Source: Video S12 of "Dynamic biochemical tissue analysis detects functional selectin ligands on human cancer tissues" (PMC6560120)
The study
The authors developed dynamic biochemical tissue analysis (DBTA), in which microspheres coated with a selectin or an antibody ("probes") are perfused over fixed human tissue sections in a parallel plate flow chamber at a defined wall shear stress. They use it to test tissues for selectin ligands that work under flow.

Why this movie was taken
It belongs to a set testing several cancer types with P-selectin probes. The tissue is a deparaffinised, formalin-fixed section of human ovarian endometrioid adenocarcinoma, not treated with sialidase; a companion movie shows sialidase-treated tissue. Probes are polystyrene microspheres, mean diameter 10 µm, coated with recombinant human P-selectin-Fc; they appear as dark circles. For this experiment the paper gives 500,000 probes/mL and 0.50 dyne/cm². Single greyscale panel, no fluorescent marker. The methods state video capture at 10 frames per second for counting adhesion, but the time between the frames supplied here is not known. No clock or scale bar is printed; flow direction and objective are not stated.

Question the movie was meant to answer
How do P-selectin-coated microspheres behave over this tissue under flow, and do any interact with it?

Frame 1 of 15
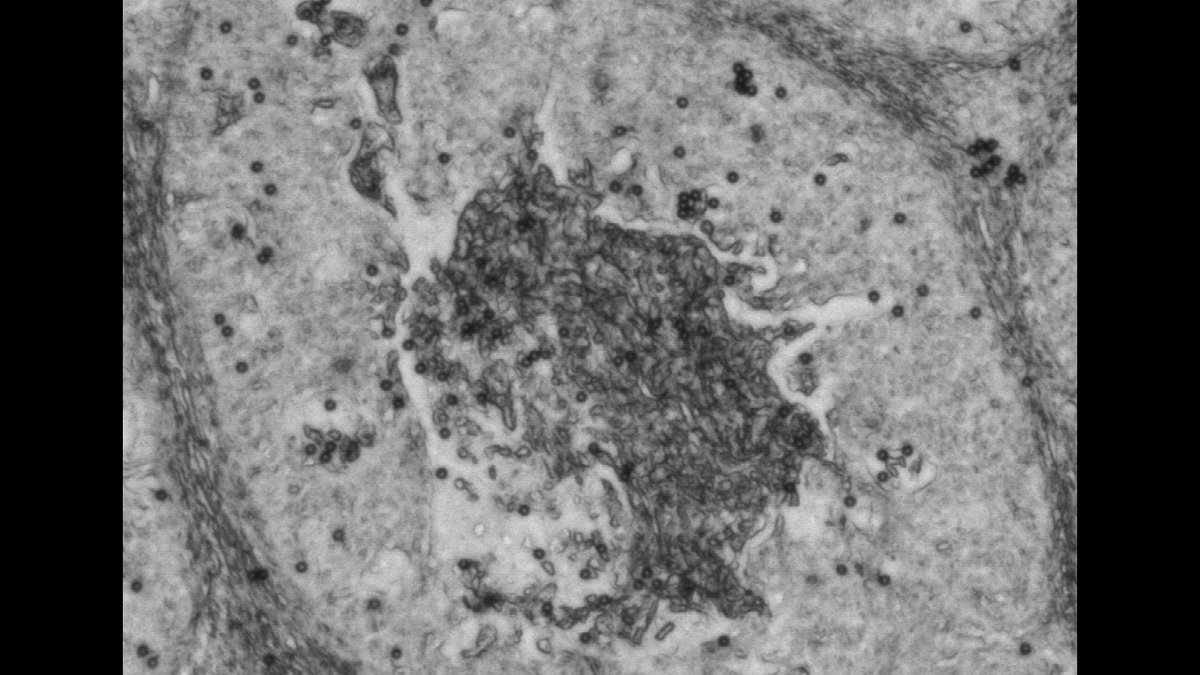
This system is a fixed tumour surface being tested for glycans that P-selectin can grip under flow. In living vessels, P-selectin on activated endothelium and platelets captures leukocytes by binding sialylated, fucosylated, often sulfated glycans on carriers such as PSGL-1. Its bonds form and break quickly, so cells tether and roll. Here the geometry is inverted: the P-selectin is on 10 µm beads, and the ligands, if present, are on the section. The tissue is dead, so only the molecular bonds can act, with fluid drag at 0.50 dyne/cm² pulling against them.

Broad, pale sheets of carcinoma epithelium, bounded by fibrous stromal bands, surround a dark, ragged core that is partly separated from them by clefts. The core is probably necrotic debris or secretion filling a gland lumen, although unstained contrast cannot settle this. Without sialidase treatment, native sialic acids should remain.

Many probes already lie over the epithelium, stroma and core, singly and in small clusters, so perfusion has evidently begun before this frame. Their sharp ring-like outlines suggest they are near the tissue plane, but one frame cannot separate bound beads from rolling, settled or passing ones. Later positions will show which are held, and clusters could also reflect bead-to-bead sticking or trapping in rough tissue.

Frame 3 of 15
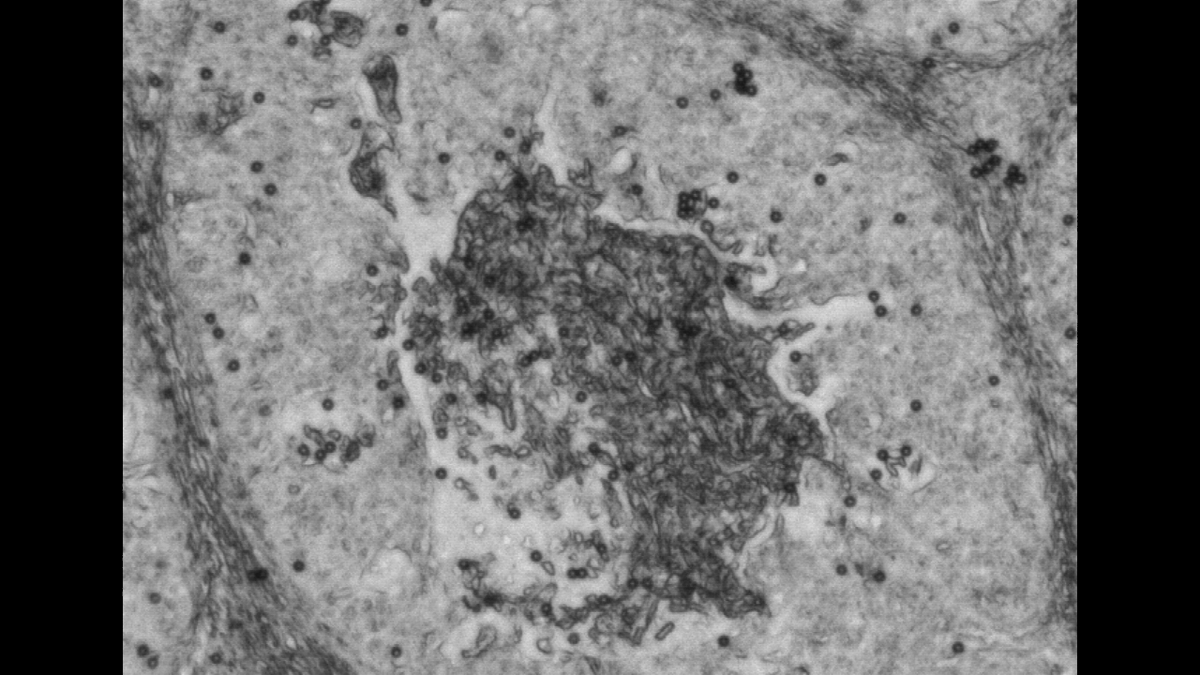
The probes now sort into different degrees of contact with the tumour surface. Many stay put over epithelium, on the stromal band and in the core, while others advance in one common direction, from the stroma on one side across the gland, which reveals the flow direction. The tissue itself does not shift, so this is real transport.

Speeds differ widely among in-focus probes. A trio over the epithelium creeps less than one bead diameter, another probe covers several diameters at a fairly steady pace, and one crosses a much longer distance in a single frame step. One probe slows as it closes on a stationary neighbour beside a cleft. Such slow, uneven travel fits P-selectin bonds forming at the leading edge and breaking at the trailing edge, probably rolling on native ligands. Rotation cannot be seen, and without a blocked-probe control, surface roughness, nonspecific sticking or bead-to-bead contact could also slow or hold probes. The unmoving clusters are especially ambiguous.

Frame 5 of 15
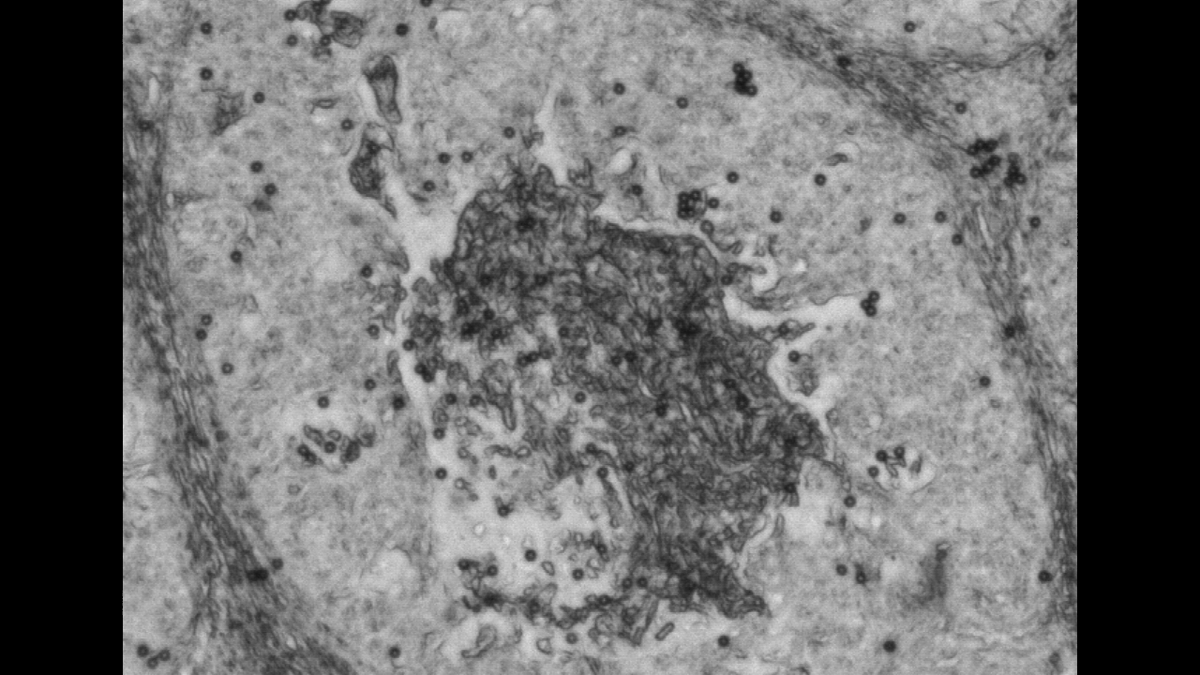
The probes continue to show at least three degrees of grip on the tumour, and the same surface gives different outcomes for different beads. Many probes stay fixed over epithelium while others pass them, so the drag is still on and these beads are held. Near the left stroma, a few creep by up to about one and a half diameters at unequal rates, fitting brief P-selectin bonds that repeatedly form and fail. By contrast, one probe travels from epithelium across the cleft onto the core at a nearly constant seven diameters per step, and another glides past a stationary bead, suggesting little or no sustained binding.

At the blind end of a cleft, an incoming probe catches up with two neighbours, so three beads now sit close together. This is probably a passage rather than a capture: the positions fit the newcomer slipping between the other two at nearly two diameters per step, against a little over two before. One neighbour stays in place and the other creeps less than a diameter. Closely spaced beads in a single frame should therefore not be counted as captures, or as beads sticking to each other.

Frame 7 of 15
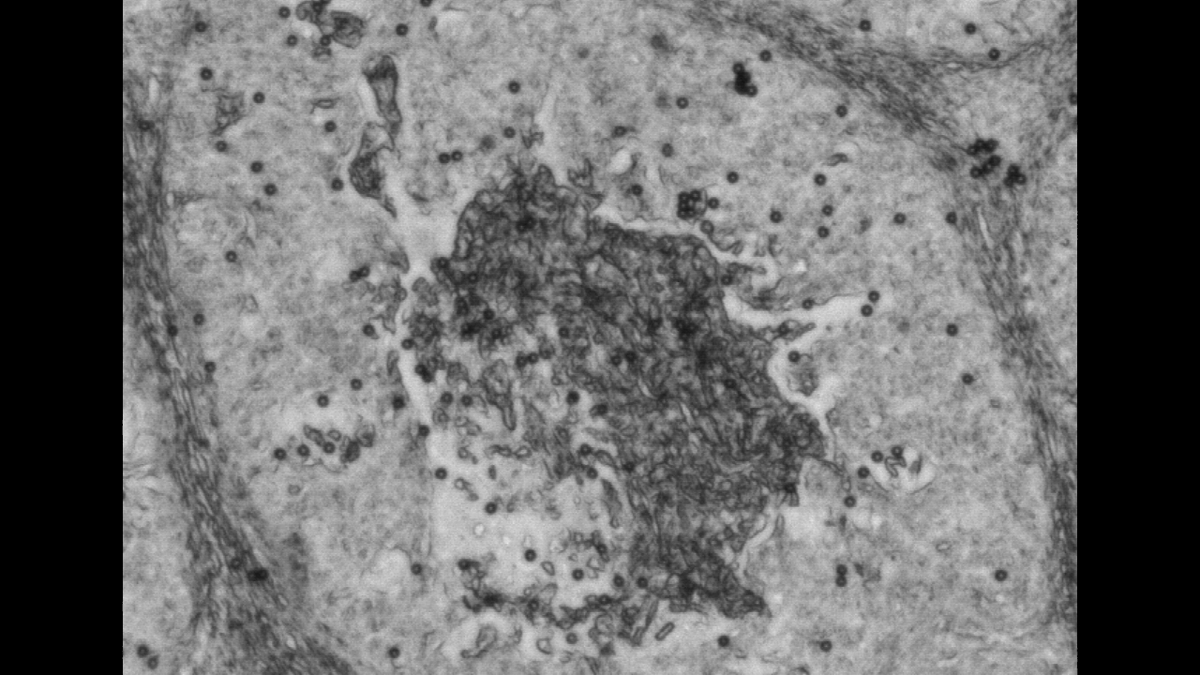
The probes' hold on the tumour surface proves reversible and uneven, as expected from fast-dissociating P-selectin bonds under steady drag. One of the slow probes near the left stroma quickens from under one diameter to about one and a half per step, as if its bonds were giving way. The opposite happens on the lower right epithelium, where an arriving probe slows from about two diameters per step to one and a half with no other bead in front of it. Such slowing on open tissue points to the surface itself, whether ligands or roughness, and not to bead contact.

At the cleft's blind end, the probe that came between two neighbours continues toward the core at roughly two and a half diameters per step. One neighbour stays put and the other barely creeps, so brief closeness to slow beads did not capture it. Over the epithelium below, another probe advances about one diameter per step until it touches a bead that never moves. Beside a small gland-like space, one probe creeps slightly, then shifts farther, consistent with bond failure and re-formation. Nearer the right stroma, two probes pass a fixed bead at roughly five diameters per step, so flow continues and local grip differs. Ligand specificity remains untested here.

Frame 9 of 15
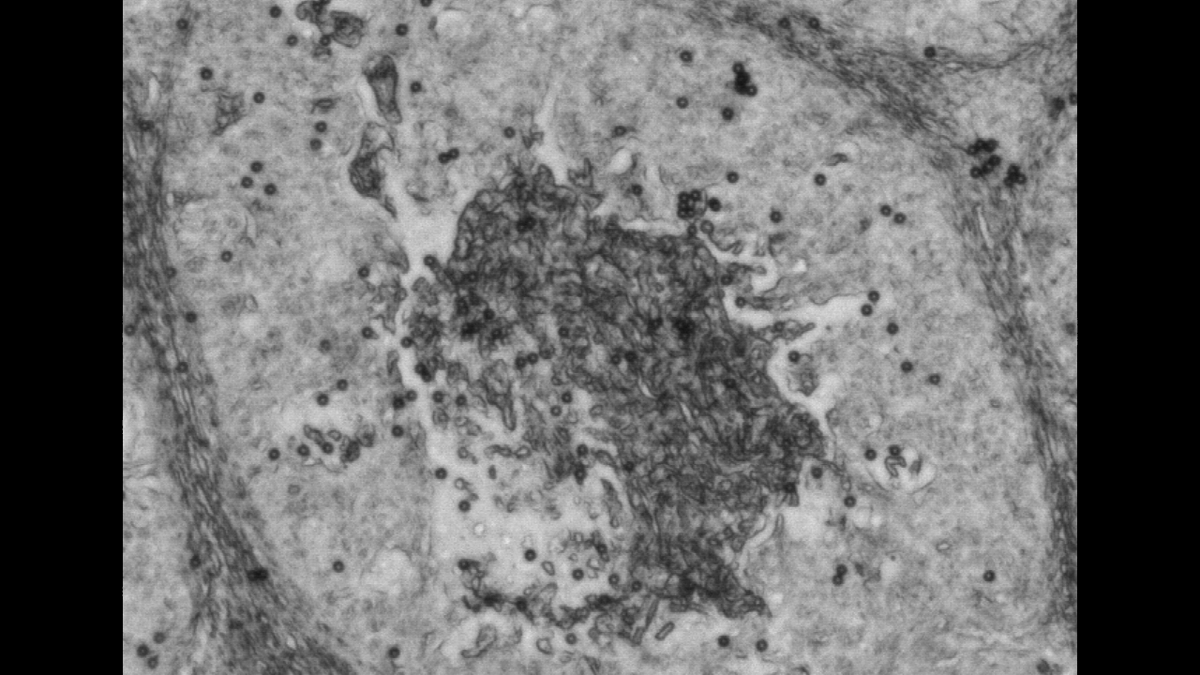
The tumour surface is still slowing some probes by an order of magnitude while the same flow sweeps others past. The clearest capture is on the lower right epithelium, where the probe that was already losing speed now drops to about two thirds and then one third of a diameter per step. It brakes gradually, with no bead in its path, which fits an increasing number of P-selectin bonds, although a rough patch of tissue could also brake it.

Over the left epithelium, what looked like a touching pair was a fast probe overtaking a held one: the held bead stays, and the other moves on more than seven diameters in one step. Nearby, a probe approaching a nearly fixed bead creeps only half to three quarters of a diameter per step, and one in the pale area beside the core moves about one. In other selectin systems such a gap marks adhesive rolling, and P-selectin-coated beads on PSGL-1 show jerky, stop-and-go motion (PMC2787012), so brief bonds probably carry these slow probes.

A probe at the cleft edge barely moves, then advances more than one and a half diameters onto epithelium, as if a bond or snag gave way. Another crosses the lower epithelium at a steady three diameters per step, so weak contact or a greater height above the tissue would both fit. Long-held clusters persist, indicating firmer binding or trapping.

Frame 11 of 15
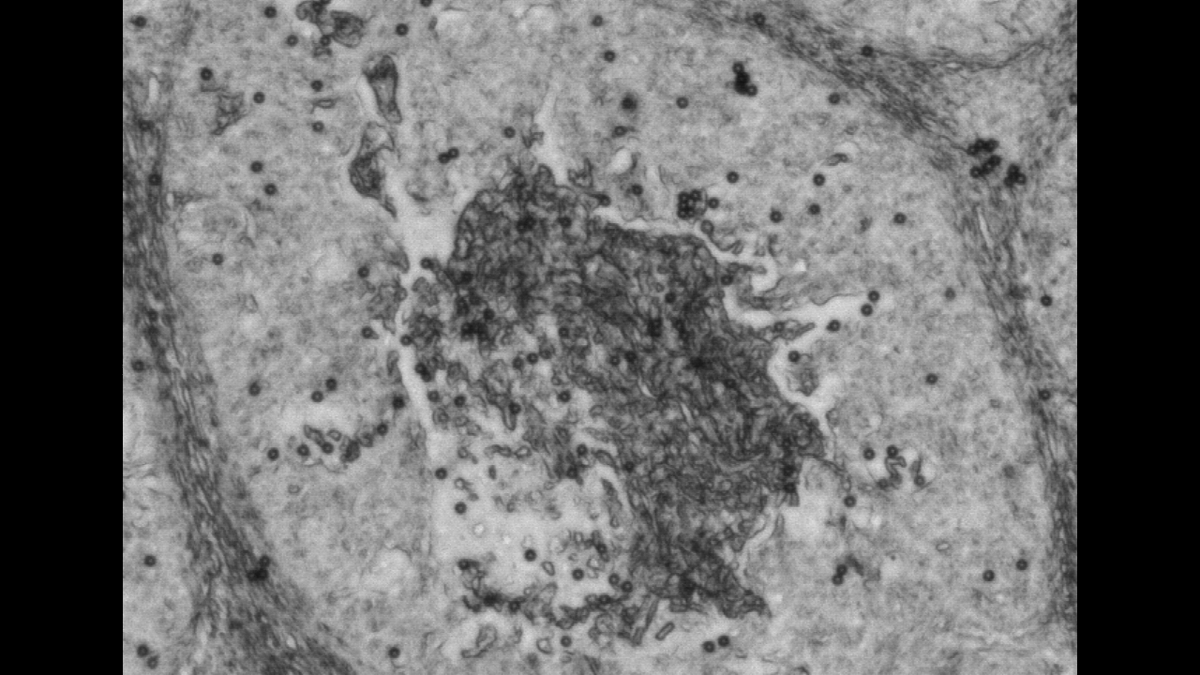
The tumour surface holds some probes completely while others go by within touching distance, so closeness to a held bead is not enough for capture. On the lower right epithelium, the probe that had been braking is now still, completing a change from travel to arrest. On the right epithelium, two near-touching probes separate, but the moving one goes on at about three diameters per step, a speed typical of steady travel over this tissue. It is therefore better read as a passer-by with little grip than as a bead torn loose from its neighbour.

Over the left epithelium, two adjacent probes and a third farther upslope creep at most about half a diameter per step. This slow, continuing advance fits repeated bond turnover better than firm arrest, though surface friction could mimic it. Over the upper epithelium, another probe brushes past a fixed bead and keeps the same four diameters per step on both sides of it. Two neighbouring beads under the same flow can thus differ completely in grip, as expected if ligands are patchy or if passing beads travel slightly higher. The compact cluster beside the core persists, consistent with multiple bonds or trapping.

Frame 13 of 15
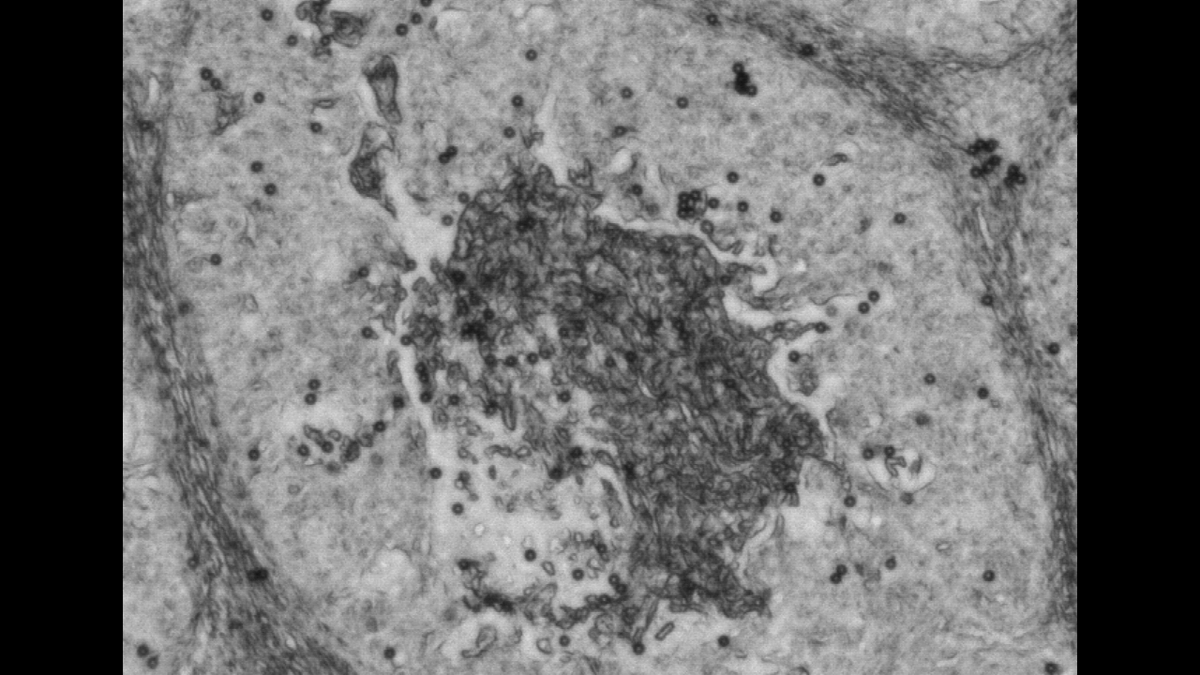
Two kinds of probe motion now stand out: steady passage, and uneven creep that is better evidence of brief gripping by the tumour surface. Two probes cross the right stromal band toward the epithelium at nearly the same, constant two and a half diameters per step, suggesting weak or uniform contact there. On the lower right epithelium, one passes a bead that never shifts, at about five diameters per step, so flow and drag continue around held probes.

By contrast, a probe on the tissue tongue beside the right-hand cleft advances about one diameter, then almost stops. In the close pair over the left epithelium, the leading bead creeps about half a diameter while its partner covers about one and a half overall. Such pauses and slips fit P-selectin bonds failing and re-forming on patchy native ligands, though snagging could produce them too. The compact clusters remain, with multiple bonds or trapping still unresolved.

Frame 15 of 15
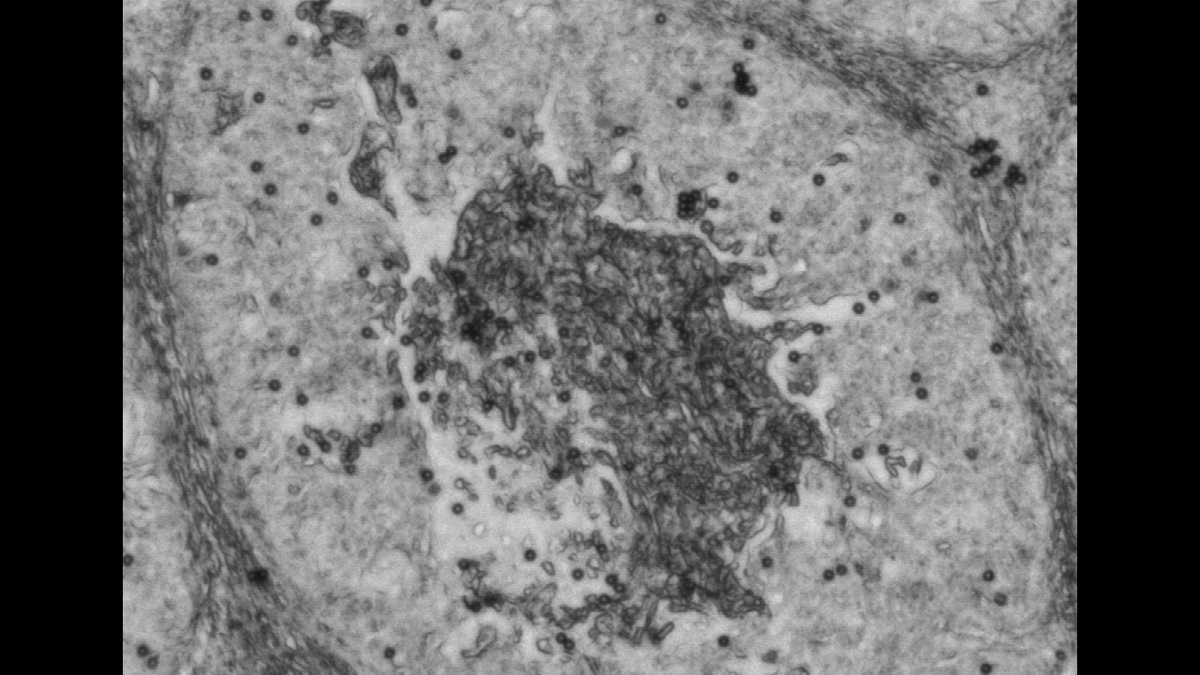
The tissue's grip still varies from bead to bead to the end of the movie, and contact between beads does not explain it. On the lower right epithelium, a probe passes a near-touching pair without slowing, at about five diameters per step both times. In that pair, one bead stays fixed while the other creeps about a quarter diameter per step and pulls away. The close pair over the left epithelium also separates, one advancing about one and a half diameters per step and the other less than half.

On the right epithelium, a probe moving at a steady two and a half diameters per step draws near another creeping about half a diameter. With similar drag on both, the slow bead is probably held by brief P-selectin bonds to patchy native ligands. The clusters have not moved, so firm binding and trapping remain indistinguishable. The movie supports slow, reversible interaction for a subset of probes, but specificity needs ligand-blocking or control-bead comparisons.

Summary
P-selectin on the probes can form short-lived bonds with suitable glycans on the fixed tumour surface, while fluid drag pulls the probes downstream. The tissue is dead, so differences in motion reflect bonds, friction, trapping and height above the surface, not cell responses. No clock is shown, so times are frame numbers.

At frame 1, probes already lay on epithelium, stroma and the dark core. By frame 3, they had sorted into stationary, creeping and steadily travelling groups, all moving from the right stroma toward the left. Many single probes and compact clusters kept their places through frame 15. Others crept by fractions of a diameter to about one diameter per step, with pauses and slips. Steady travellers covered about two to four diameters per step, and the fastest five to eight. Holding could be lost: a probe near the left stroma crept at about half a diameter per step or less to frame 4, then reached one and a half or more by frames 7 and 8. It could also begin: on the lower right epithelium, a probe arriving at two diameters per step around frame 5 braked over four steps and stayed put from frame 9 to 15. Closeness alone did not capture beads. The probe among three close beads at a cleft at frame 5 passed through with only slight slowing.

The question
The movie answers the question partly. P-selectin probes behave in several ways on this untreated tissue: some stay put, some creep unevenly and others pass freely. A subset interacts with the surface in a manner consistent with rolling and adhesion on native ligands. The companion movie of sialidase-treated tissue sharpens this. Over 15 frames, the same tracking found 23 to 41 creeping probes here, depending on how strictly probes were detected, but none or one on treated tissue. There too, some probes sat still and others passed at two to three or up to seven or eight diameters per step. Stop-and-go creep is therefore the best sign here of sialic-acid-dependent grip. Stillness or steady travel alone is weak evidence. The comparison is one field of each condition, with no clock to confirm equal frame intervals, and rotation is invisible. Fc-only beads, calcium chelation or P-selectin blocking on this tumour would be needed to assign the grip to P-selectin.

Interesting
First, two probes beside the small gland-like space moved in uneven steps. One stayed put from frame 1 to 5, advanced about a diameter by 9, paused until 13, then advanced nearly another diameter by 15. Stop-and-go motion is known for P-selectin beads on PSGL-1 (PMC2787012), so this could reflect patchy ligands. I am moderately sure of the motion, less of the cause. Full-rate tracking, then ligand staining of the same section, could test it.

Second, over the upper epithelium, a probe slowed sharply from frame 4 to 7 as it neared a held one, and the pair persisted from 9 to 15. It was already braking about two diameters away, so a shared ligand-rich patch or altered local flow may matter more than contact. Other probes passed held ones without slowing, so confidence is low. Varying probe density and comparing retention near and away from held probes would test this.

Third, probes were held on stroma and core as well as epithelium, and some stationary probes also occur on sialidase-treated tissue. Sulfated glycosaminoglycans would not need sialic acid, and chondroitin sulfate is a P-selectin ligand on breast cancer cells (PMC3218947), but trapping is equally plausible, especially in the core. Chondroitinase or heparinase, with control beads, could separate these; confidence is low.

